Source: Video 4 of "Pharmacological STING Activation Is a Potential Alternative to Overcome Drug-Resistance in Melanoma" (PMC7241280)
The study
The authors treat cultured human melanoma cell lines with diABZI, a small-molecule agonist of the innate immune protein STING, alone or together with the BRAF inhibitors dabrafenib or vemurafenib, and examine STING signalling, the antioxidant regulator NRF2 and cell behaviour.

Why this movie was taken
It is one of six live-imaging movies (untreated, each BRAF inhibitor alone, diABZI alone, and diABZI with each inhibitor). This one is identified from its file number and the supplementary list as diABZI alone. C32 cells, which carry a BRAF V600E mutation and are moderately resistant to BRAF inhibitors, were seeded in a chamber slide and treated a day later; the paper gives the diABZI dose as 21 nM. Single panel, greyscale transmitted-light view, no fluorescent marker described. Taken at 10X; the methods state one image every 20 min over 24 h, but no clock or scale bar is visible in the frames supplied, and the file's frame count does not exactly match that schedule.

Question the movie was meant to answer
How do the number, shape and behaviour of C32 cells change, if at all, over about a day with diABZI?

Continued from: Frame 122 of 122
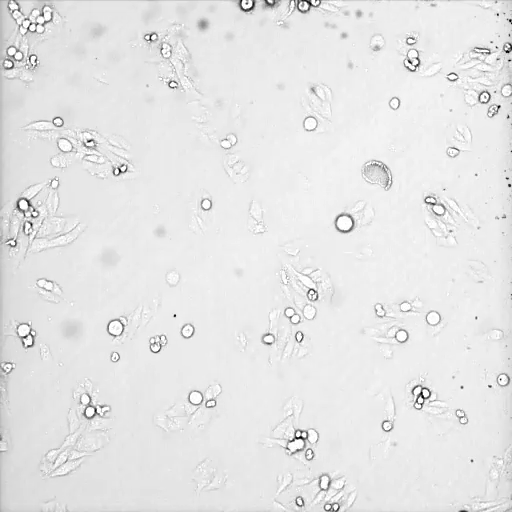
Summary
C32 cells balance adhesion, division and death, while diABZI is expected to activate STING directly, without cGAMP. The movie shows behaviour, not STING activity. The file repeats images: its 122 frames hold 72 distinct ones, which at 20 min each span about 24 h.

In the first 1.7 h (frames 1–9), many rounded or blebbing cells re-spread, probably recovering from handling. By 6.7 h (frame 35), cells round up, divide and flatten again. At 9.7 h (frame 50) most cells are flat and few are rounded. From about 10 to 15 h (frames 50–78), cells in several islands bleb and condense without re-spreading, which fits apoptosis. From about 16 h (frame 85), a stronger mitotic wave begins and cells keep dividing almost to the end (frame 122, 23.7 h), although some divisions look faulty and deaths continue. Mitotic spheres, re-spreading daughters and dying cells therefore coexist, so roundness alone does not reveal fate.

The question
The movie answers this partly. Shape changes from mixed rounded and spread cells (frame 1), to mostly flat cells (frame 50), to many spheres and paired daughters among flat cells (frames 109 and 122). Divisions are clear in frames 35 and 91–119; apoptosis-like deaths begin by frame 40, cluster in frames 57–78 and continue later. Divisions add cells and deaths remove them, but neither was counted, so net growth is unproven. diABZI alone did not abolish division or detach most cells.

The untreated movie differs in two ways. Its field starts with almost no free rounded cells, against about nine here, so the initial rounding is not a general feature. Its rounded cells rise after about 10 h to roughly ten at 13–15 h, then fall to about four at the end; here they climb from about eight at 11 h to nearly thirty over the last four hours. That suggests more, later or longer rounding with diABZI. It is one field each, at different density, and the count mixes mitotic, daughter and dead cells. Whether diABZI raised death or slowed growth still needs counts and replicates.

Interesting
1. Rounding is rare at frame 50 but widespread by frame 109 and does not subside as in the untreated field. Partial synchrony, slower mitosis, slow re-spreading or retained dead cells could explain it. I am confident of the rise, not its cause. Tracking mitotic duration with H2B and FUCCI reporters, with and without diABZI, would separate these.

2. Some divisions may fail: pairs merge under one outline (frames 18, 45, 105 and 122), and one such oval later breaks into dark bodies (frame 112). One cell gives three unequal bodies (frame 86), and a large, repeatedly lobed sphere stays single to the end. Furrow regression or polyploidy is possible, but overlap makes confidence low to moderate. Labelled chromatin and tubulin, with untreated controls, would test this. Micronuclei should also be checked, since they can activate cGAS.

3. Sisters can differ: one condenses while the other probably re-spreads (frame 78), and some rounded cells bleb without visibly dividing (frames 102–112). Unequal apoptotic thresholds or death in mitosis could explain this, with moderate confidence. Strong STING signalling kills T cells but not fibroblasts or macrophages (PMC5585373), so the outcome in C32 cannot be assumed. A caspase-3/7 reporter, lineage tracking, and STING knockout or BAX/BAK loss would test the cause.

